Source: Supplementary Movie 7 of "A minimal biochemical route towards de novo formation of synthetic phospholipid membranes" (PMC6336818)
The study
A cell-free system with no living cells. The authors use the soluble mycobacterial enzyme FadD10, which makes fatty acyl adenylates from fatty acid and ATP, together with amine-functionalized lysolipids designed to couple to them, and test whether this chemistry can make phospholipid membranes.

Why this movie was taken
It is the control for the microfluidic feeding experiments. Giant vesicles of synthetic phospholipid 3, prepared with FadD10 and ATP inside, are held in chambers (230 µm wide, 80 µm high) reached by diffusion only. The supplied solution contains sodium dodecanoate, ATP and MgCl2, but the amine-functionalized lysolipid is replaced by Lyso C16:0 PC-OH, which lacks the amine. Flow starts just after the first image; osmolarities were matched. Single panel, fluorescence, Texas Red channel (Texas Red DHPE, a membrane dye), shown in grey on a logarithmic intensity scale. 37 °C, frames 5 min apart, about 8 h; printed clock reads 00:00 to 07:50 (h:min). Scale bar 20 µm.

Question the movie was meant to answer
What happens to the number, size, shape and brightness of the vesicles over time when the control lysolipid is supplied, and when?

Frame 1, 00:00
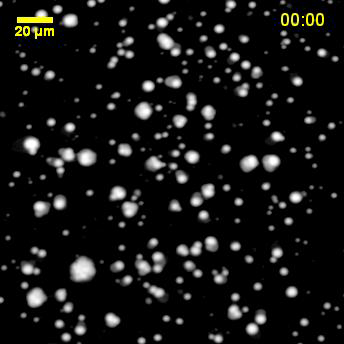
These giant vesicles are a cell-free imitation of membrane growth: shells of synthetic phospholipid 3, stained by Texas Red DHPE, enclosing FadD10 and ATP. FadD10 activates dodecanoate with ATP to form dodecanoyl adenylate, a reactive acyl donor. In the full system, the amine of a functionalized lysolipid attacks this adenylate, forming an amide bond and giving a two-chained phospholipid that can join the bilayer. Here the supplied lysolipid, Lyso C16:0 PC-OH, has no amine, so adenylate can form but should have no efficient partner. The control therefore asks what fatty acid and a single-chained lysolipid do to these membranes when no new phospholipid is made. Both are amphiphiles that could insert into bilayers or, at high enough levels, solubilize them.

Before the feed arrives, the population is intact and dense: well over a hundred vesicles, mostly a few micrometres across, with the largest about 14 µm. Many are round and separate, while others touch in small clusters or have lobed outlines, probably adhering neighbours or multi-compartment vesicles. They look filled rather than ringed, which may reflect out-of-focus membrane and the logarithmic scale as much as internal lamellae, so lamellarity cannot be judged. This is the baseline for number, size and dye signal.

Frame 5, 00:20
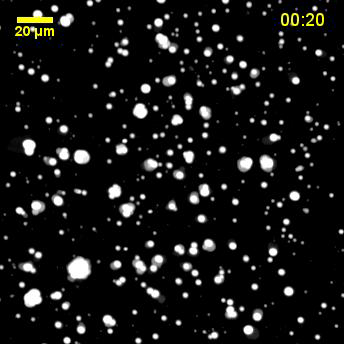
The membranes tolerate the first 20 minutes of feed: nearly every sizeable vesicle can be matched to its starting counterpart, with no wave of bursting, fusion or growth. Dodecanoate and the amine-free lysolipid have to diffuse into the chamber, so the amphiphile dose reaching the vesicles may still be low. Little insertion or solubilization is therefore evident, though the feed's arrival cannot be seen directly.

The vesicles look sharper, brighter and slightly smaller, and more tiny ones are visible, but these differences rise and fall with focus, so they are not evidence of dye gain, shrinkage or division. The sharper view supports the earlier reading of lobed bodies as clusters: bright vesicles sit against much dimmer compartments, which probably carry fewer membrane layers. A few of these dim lobes have faded or become hard to see, perhaps an early loss of the thinnest membranes, perhaps just focus. Some small vesicles have shifted or drifted in, as expected for loosely held ones.

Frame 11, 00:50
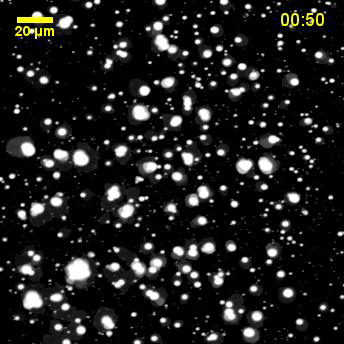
The vesicles begin to spread thin membrane around themselves, while their bright bodies hold together. From 00:25 to 00:35 dim, flat, sharp-edged patches grow out beside most of the larger vesicles, some as wide as neighbouring clusters. At 00:05 the small vesicles were in similarly good focus, yet only a few vesicles near the margins had such a lobe, so most of the patches are probably new. Their outlines suggest few-layered bilayer wetting the chamber floor, perhaps from outer compartments that collapse or open. They dip at 00:40 and return in place by 00:45, which is a detection effect because they lie near the floor of the logarithmic scale. The amine-fed vesicles in the same paper spread similar patches within 25 minutes, so this early response needs no missing amine and is not evidence of synthesis.

A few multi-part bodies also become more compact: a two-part vesicle at the edge of the population is a single oval by 00:25, while its dim lobe widens. Otherwise the sizeable vesicles match one to one, and none clearly bursts, divides or grows. A small three-part cluster that settles among larger vesicles by 00:30 probably drifted in.

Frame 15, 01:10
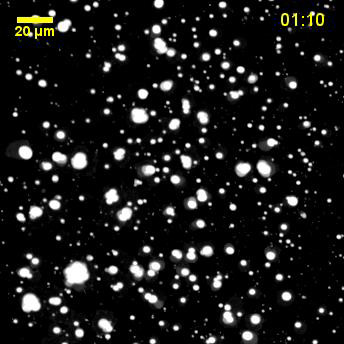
The bright vesicles remain stable at 01:10. The sizeable bodies still match one to one, and the largest keeps its lobed outline at about 15 µm. None visibly bursts, fuses or divides, so supplying fatty acid and amine-free lysolipid has produced neither detectable growth nor wholesale solubilization.

What changes is the thin membrane beside them. The area of flat dim patches roughly halves between 00:50 and 01:05 although the vesicles stay as sharp as before, so part of this loss is probably real. Lysolipid and dodecanoate could extract lipid and dye first from the thinnest membrane, which has least in reserve; patches could also detach or retract.

Much of the rest drops out of view by 01:10 across the whole field. The faintest patches vanish while the strongest lobes persist, dimmer but in place. The smallest vesicles dim slightly in the same frame, as they did around 00:40, so a small drop in focus or signal near the floor of the logarithmic display adds to this last step. Whether the patches return when the view sharpens will separate the two.

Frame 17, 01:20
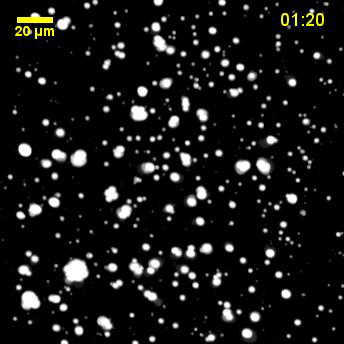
The bright, dye-rich vesicles remain intact and in register through 01:20, with no clear fusion, division, growth or bursting. Seventy to eighty minutes of control feed has therefore not measurably enlarged them or dissolved them wholesale, as expected if the amine-free lysolipid cannot couple to the adenylate.

The thin membrane beside them keeps fading. The broad dim lobe on one vesicle near the field edge is weaker at 01:15 and gone by 01:20, while its bright partner stays unchanged. Stronger lobes elsewhere persist, though dimmer. That order, faintest first, fits gradual loss of lipid or dye from few-layered membranes by dodecanoate and lysolipid, or rupture of that one compartment. However, the smallest vesicles also look softer and dimmer and many specks disappear across the field, so slight defocus could push the faintest membrane below the display floor. The patches have not recovered as they did after 00:40, which slightly strengthens real thinning without establishing it.

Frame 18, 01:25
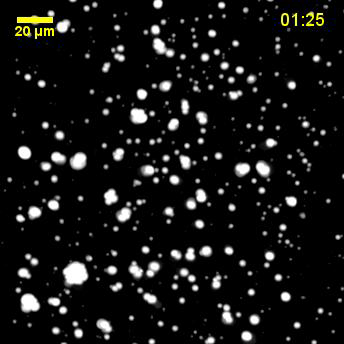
The dye-rich vesicles still match their earlier number and outline at 01:25, while the thin membrane beside them has nearly dropped out of view. Several dim lobes that had survived to 01:20 are almost gone, including the one under the largest vesicle and the broad one beside a mid-sized vesicle on the far side of the field. Only the strongest persist, as thin rims or faint smudges.

This step says little about the membranes. The edges of vesicles throughout the interior soften together, the smallest vesicles lose about a third of their displayed peak within five minutes, and many specks disappear. Defocus therefore explains the latest fading best, because chemical extraction should not blur thick and thin bodies alike. The thinning that began before 01:05, while the view was still sharp, is not explained in this way, and dodecanoate and lysolipid remain plausible agents for it.

All vesicles shift together by 1 to 2 µm, so the stage or chamber moved rather than the vesicles. None visibly bursts, fuses, divides or grows, so there is still no sign of net membrane synthesis.

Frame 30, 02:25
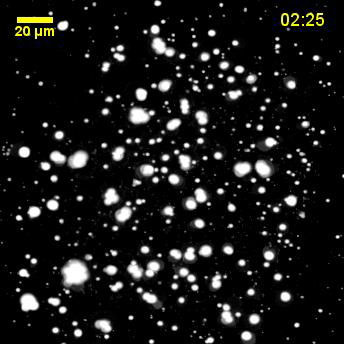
The outermost vesicles begin to lose membrane while the interior stays intact. In one corner of the field, well-separated round vesicles shrink from about 4.8 µm at 01:30 to 4.2 µm by 01:45 and 3.1 µm by 02:20, leaving small compact bodies in the same places. Vesicles along several other margins also look smaller or dimmer at 02:20, whereas central ones are unchanged or slightly broader, although the view in the centre is as sharp as at 01:30. Loss from the outside inward is expected if dodecanoate and lysolipid reach these vesicles first and strip or collapse them; field-edge illumination alone should not shrink one corner first.

The thin membrane follows the same pattern. Interior lobes fade with focus through 02:15 and return by 02:20 to 02:25, beside the largest vesicle, the paired vesicles and several mid-sized ones. The broad patches nearer the margin, including the large lobe on the edge vesicle, do not recover their earlier extent. Where that lobe lay, a cluster of small bodies is present by 02:20, so its membrane may have rolled up or broken into them. Interior vesicles still match one to one, with no clear bursting, fusion or division.

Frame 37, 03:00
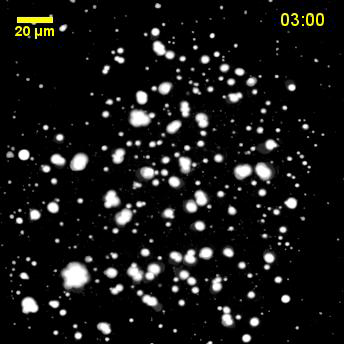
The loss of membrane now runs round most of the population's margin, while the centre remains stable through 03:00. Vesicles nearest one edge shrink from about 3.7 µm at 02:20 to 2.4 µm, and those along the opposite edge from about 4.3 to 3.2 µm; a third side follows later, and many faint specks there disappear. Central vesicles keep their width and lobes and match one to one. The shrinkage is progressive, differs in timing between sides and leaves compact bodies in place, so an amphiphile front entering from outside explains it better than uneven focus or illumination. Dodecanoate and lysolipid probably extract membrane or make it collapse; no growth or synthesis is evident.

A different response starts at one margin. The cluster of small bodies on the site of the former thin lobe enlarges and combines into one dim body beside the bright round vesicle. Further specks appear in place from about 02:50, as a column near the edge and then as a string slightly farther in. They were not seen drifting in, and no parent is seen budding. They may be membrane or amphiphile-rich droplets gathering from material that was too thin or dispersed to see.

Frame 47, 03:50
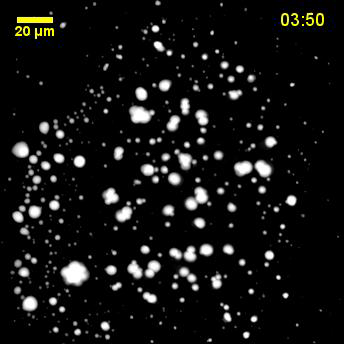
The vesicles on one side of the field remodel strongly, while other margins keep losing membrane. From about 03:05 the strings of small bodies along that margin enlarge over successive frames and new ones extend inward as a curved band, adding dozens by 03:50. Existing vesicles there merge and round up: the bright round vesicle joins its dim neighbour by 03:20 and becomes one oval by 03:25, and another close pair merges by 03:30. Others shrink first and swell later. A lobed one near the edge rounds up, another widens from about 6 to 9 µm and dims, and the large oval vesicle farther in shrinks from about 10 to 6.5 µm.

This advance suggests a diffusing amphiphile front. Dodecanoate and lysolipid could insert into membranes, extract lipid and dye from dye-rich bodies, and help redistribute them to small bodies; no parent visibly buds. Swelling therefore need not mean phospholipid synthesis.

On the opposite side the visible membrane falls by more than half from 03:00 to 03:50, leaving compact points without a comparable band of new bodies. Vesicles in the centre mostly stay matched, although their dim lobes have disappeared and the view has softened.

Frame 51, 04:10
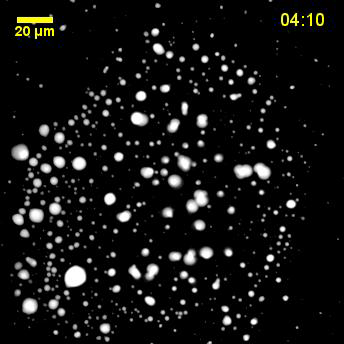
The remodelling now closes in from several margins, and it turns clustered membranes into compact single bodies. The largest loses its scalloped lobes by about 04:05, becoming smooth and shrinking from about 15 to 12 µm. Just inward, a four-lobed cluster rounds up from about 9 to 6 µm, and its two-part neighbour follows partway, while more central clusters stay lobed. This outside-in order supports a diffusing amphiphile front. Dodecanoate and lysolipid probably loosen lipid packing, letting adhering compartments merge, and extract some lipid and dye.

Dozens of small vesicles meanwhile appear or enlarge in place, including along the far and lower margins, with no visible budding. They may be taking up lipid and dye released by shrinking bodies, or swelling with fed amphiphile; mixed amphiphile droplets are also possible. Neither requires phospholipid synthesis. On the margins where vesicles had only shrunk, small bodies now appear as well, so the front nearly surrounds the population and its two effects, loss at the outside and regrouping just inside, follow each other inward.

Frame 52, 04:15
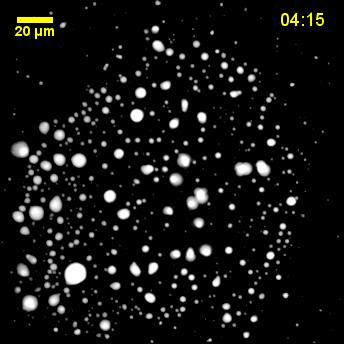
Compaction reaches the interior of the population. Clusters of touching compartments become single bodies: the bright lobed vesicle above the centre rounds up from about 9.5 by 7.5 to 7.5 µm, and several two-lobed vesicles above and below the centre become ovals or teardrops. In the first of these a dim crescent beside a bright round core is present at 04:10 and gone at 04:15, so the outer compartment may have merged, collapsed or been stripped; the images cannot tell which. The most central cluster and the far-side pair remain lobed, still consistent with an inward-moving front.

At the outer margin, some larger vesicles do seem to absorb small neighbours: a round one becomes a teardrop pointing to where its small partner had been, and two others change similarly. Near the lower edge, specks also combine into fewer, larger ones. These mergers lower the count only locally; over the whole field it holds near 400, because small bodies keep becoming visible.

Dodecanoate and lysolipid probably weaken the barrier to fusion. Teardrops may be caught mid-rounding, or relax slowly because they are multilayered or amphiphile-rich. Redistributing existing membrane this way requires no new phospholipid.

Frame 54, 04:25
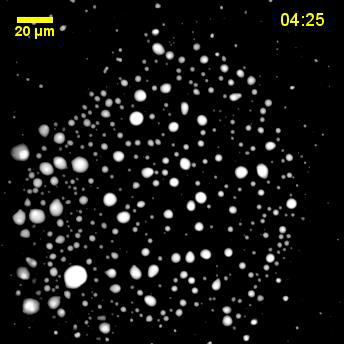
The last lobed bodies in the interior and on the far side have now collapsed into compact forms, completing the inward sweep. The most central cluster goes from about 9 µm and four-lobed to a round 6.5 µm body. It also draws away from its shrinking partner instead of fusing with it. One member of the far-side pair rounds up to about 7 µm, and a vesicle just above the central cluster drops from about 7.5 to 5 µm by 04:20, losing its soft periphery. Merging alone cannot explain such shrinkage: dodecanoate and lysolipid probably also permeabilize or strip membranes, so the compartments lose enclosed volume or outer layers and leave a dense lipid body.

Toward the margin that remodelled first, fusion dominates. Several small neighbours vanish as adjacent bodies enlarge or become teardrops, one widening from about 6 to 7.5 µm, and a small central pair also becomes one oval. The count therefore begins to slip, from about 406 to 388 visible bodies, without evidence of new phospholipid.

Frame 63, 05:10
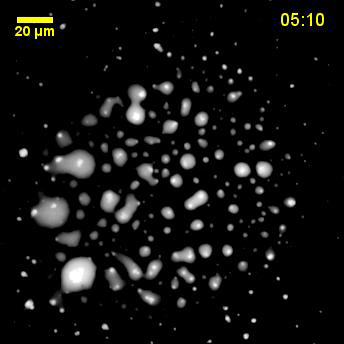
The membranes enter a second, stronger phase: they swell, dim and fuse into large soft bodies, again led by the first-affected margin. Three neighbours there become one body about 20 µm wide by 04:50-05:10; another trio joins by 05:00 into an elongated one. The largest broadens from about 13 to 19 µm, and fusion now reaches the interior, where two big round vesicles share a neck and a close pair becomes a rod. The count falls sharply.

Bright points inside these bodies and at their corners look like dense, unmixed remnants, some perhaps pinning the outline and slowing rounding. Dodecanoate and lysolipid probably dilute the dye and fluidize the lipid, though flattening could also widen bodies.

Outside this zone, bodies lose their dim envelopes and leave compact bright residues, one going from about 10 to 5 µm, which suggests solubilization or rupture after swelling. The compact forms at 04:25 were therefore transient, not an endpoint. None of this requires phospholipid synthesis.

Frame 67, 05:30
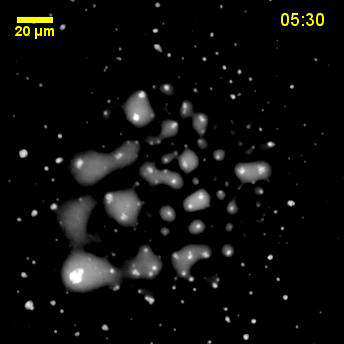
Fusion now spreads through nearly the whole population, as soft, amphiphile-rich material joins into a few bridged bodies and draws inward. The largest forms a neck with an inner neighbour by 05:20, takes it in by 05:25 to reach about 33 µm long, and then touches the dim body beside it through a faint bridge. The far-side pair joins between 05:20 and 05:25, while the earlier necked pair needs 10 to 15 minutes to become one blunt body, so relaxation is slow: the material is probably viscous, under low tension or pinned.

Bright dense remnants stay nearly fixed while the outer bodies retreat past them by up to about 15 µm, which supports anchoring at such points. Material probably dissolves on the feed-facing side while fusing inward. Outlying bodies, such as the arched one, fade to specks without visibly joining another, so solubilization also lowers the count. The swollen bodies dim, consistent with dilution or lipid loss; none of this requires new phospholipid.

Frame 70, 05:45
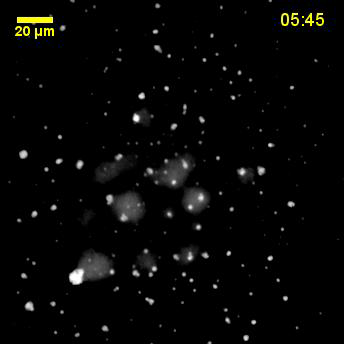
Solubilization now overtakes fusion. The last clear merger comes first: by 05:35 a small neck joins the two-lobed central body to its round neighbour, and by 05:40 their C-shape has filled in. From then on the soft bodies dim and contract everywhere, fastest after 05:40. The largest loses both bridges and shrinks from about 31 to 20 µm; its dim upper partner almost disappears, and the far-side rod becomes two points with a faint haze. The most interior bodies last longest, as expected for an inward-diffusing feed.

The dense remnants barely move or dim as soft material withdraws past them, leaving the brightest exposed at the outer edge of the largest body. That argues against bleaching or defocus. Dodecanoate and lysolipid probably carry lipid and dye into micelles or small aggregates too dilute to see, while the remnants are a resistant, possibly surface-stuck phase. The logarithmic display may exaggerate the final drop. The swollen bodies were thus another transient on the way to dissolution, not growth.

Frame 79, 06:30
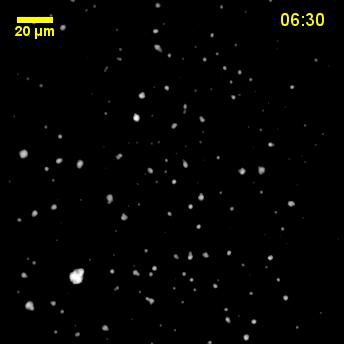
Solubilization runs to completion: no recognizable vesicle or soft body is left. The end is abrupt. The largest body, about 20 µm wide at 05:45, is a faint smudge by 05:50, as are the last interior bodies, and all haze is gone by 05:55. So fast a finish after the slow inward advance suggests a threshold. In other lipid-detergent systems, membranes take up amphiphile until saturated, sometimes swelling or fusing, and then break down into mixed micelles (PMC6733941, PMC10035035); dodecanoate and lysolipid probably do this here, although the logarithmic display may sharpen the drop.

From 06:00 to 06:30 little changes. The dense remnants, including the brightest at about 9 µm, hold position and shape while the faintest specks weaken. Points that lay within the soft bodies stay exactly in place without them, supporting surface attachment. Nearly all remnants lie where a vesicle stood at the start, so they probably derive from vesicles: resistant lipid aggregates, or debris onto which dye-bearing material such as magnesium dodecanoate has adsorbed. Their composition was not imaged. Without the amine, the feed destroyed the membranes with no sign of lasting growth.

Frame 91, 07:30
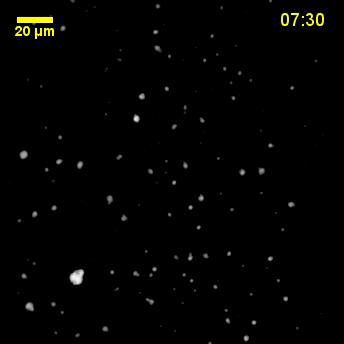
The system has reached its endpoint: from 06:30 to 07:30 no vesicle re-forms, and the dense remnants neither grow, fuse nor move. Neighbours only a few micrometres apart stay separate, and even small ones hold their positions for an hour, where free particles that size would wander by Brownian motion, so they are very probably stuck to the chamber surface. The largest keeps its notched outline at about 9 µm instead of rounding as a fluid body would, which fits a solid-like or gelled aggregate, though its composition remains unknown.

The main trend is a field-wide dimming. About a quarter of the remnants visible at 06:30 fall below detection, and mid-sized ones lose nearly a third of their displayed intensity, which on a logarithmic scale is a substantial loss of dye signal. The largest narrows only slightly. Gradual bleaching of Texas Red, leaching of dye and lipid into the amphiphile-rich solution or a slow focus change could each cause this. It is far slower than the collapse around 05:45 to 06:00, so bulk solubilization is over. Continued feeding without the amine rebuilds no visible membrane.

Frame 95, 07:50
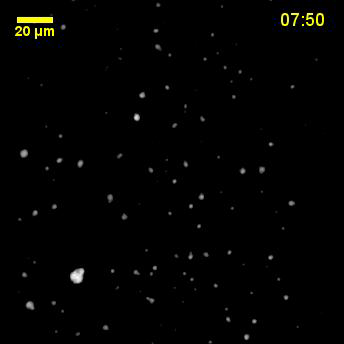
The remnants stay inert through 07:50. From 07:30 each keeps its place relative to its neighbours, the largest keeps its notched outline at about 9 µm, and the whole set shifts together by under 1 µm, as expected for stuck material carried by small stage movements. Dimming continues, but the number of visible specks falls, partly recovers around 07:40 and falls again, so over these 20 minutes I cannot separate dye loss from focus or flicker at the detection limit.

Over the whole run, the amine-free feed spread thin membrane around many vesicles in the first hour, left interior vesicles stable for more than three hours, stripped the outermost ones from about 01:45, remodelled and fused the rest from the margins inward, swelled and dimmed them, then dissolved them by about 05:55. The inward order and abrupt end fit amphiphile building up to a solubilizing level. Dodecanoate and lysolipid therefore cannot sustain these membranes here. In the amine-fed movies of the same paper, vesicles last beyond 11 hours and put out thin-walled buds and tubes, so amine coupling probably protects them by consuming amphiphiles to make phospholipid, although chemistry was not imaged.

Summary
This cell-free system should build phospholipid when FadD10 turns dodecanoate and ATP into a reactive adenylate that couples to an amine-bearing lysolipid. Here the lysolipid lacked the amine, so the fed amphiphiles could enter membranes without efficient conversion to phospholipid. Many vesicles spread thin, flat membrane around themselves between 00:25 and 00:35; most of it was lost by about 01:30. From about 01:45 the outermost vesicles shrank to compact bodies, first in one corner and then along most margins, while interior vesicles kept their number and size beyond 03:00. Small bodies appeared at one margin from 02:20, multiplied inward after 03:05 and surrounded the population by 04:10. Between 04:05 and 04:25 clustered bodies rounded up and shrank, progressively inward. From about 04:50 to 05:35 material swelled, dimmed and fused into soft bodies over 30 µm long, while outlying vesicles lost their envelopes. Visible area fell after 05:20 and the soft bodies vanished by 05:55, leaving immobile remnants that slowly dimmed to 08:00. A diffusing amphiphile front that destabilizes and then solubilizes membranes explains this best, but neither feed nor chemistry was imaged.

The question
The movie answers this clearly for outcome and timing, partly for amounts. Interior vesicles are stable to beyond 03:00 (compare 01:30 with 03:00), but vesicles at the margins had by then lost roughly half or more of their visible area on three sides. Small bodies then raise the count to about 400 while clusters become rounder and often smaller (04:10). Fusion and outer loss lower it to about 135 by 05:30, with surviving bodies larger, softer and dimmer. All recognizable vesicles are gone by 05:55, and only compact residues remain. The enlargement is transient and gives no evidence of phospholipid synthesis. In the paper's amine-fed movies, by contrast, vesicles survive beyond 11 hours and extend thin-walled buds and tubes. Brightness is the weakest measure, because the logarithmic display, focus and dye redistribution prevent reading it as membrane amount.

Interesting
First, the residues occupy sites of original vesicles: about 94% lie on a vesicle present at 00:00, against about 16% expected by chance. This favours vesicle-derived, surface-held material over precipitate formed randomly from the feed; adsorption onto vesicle debris remains possible. I am confident of position, not composition. Raman imaging or photobleaching recovery could test composition and fluidity.

Second, dense points coexist with dim, fusing material, and bodies take minutes to relax. This may be phase separation between resistant lipid and a fluid amphiphile-rich phase; confidence is moderate. Confocal imaging with an aqueous lumen dye would distinguish swollen vesicles from lipid droplets, and polarized light could reveal ordered phases.

Third, loss begins at the margins hours before the interior changes, yet the last bodies disappear within about 15 minutes. A front combined with a solubilization threshold is likely, though the display may sharpen the end. The early spreading of thin membrane also occurs in an amine-fed movie, so it is probably not caused by the missing amine. Stepped doses of dodecanoate and lysolipid, separately and together, with tracer diffusion and linear intensity, would test this and identify the disruptive component.

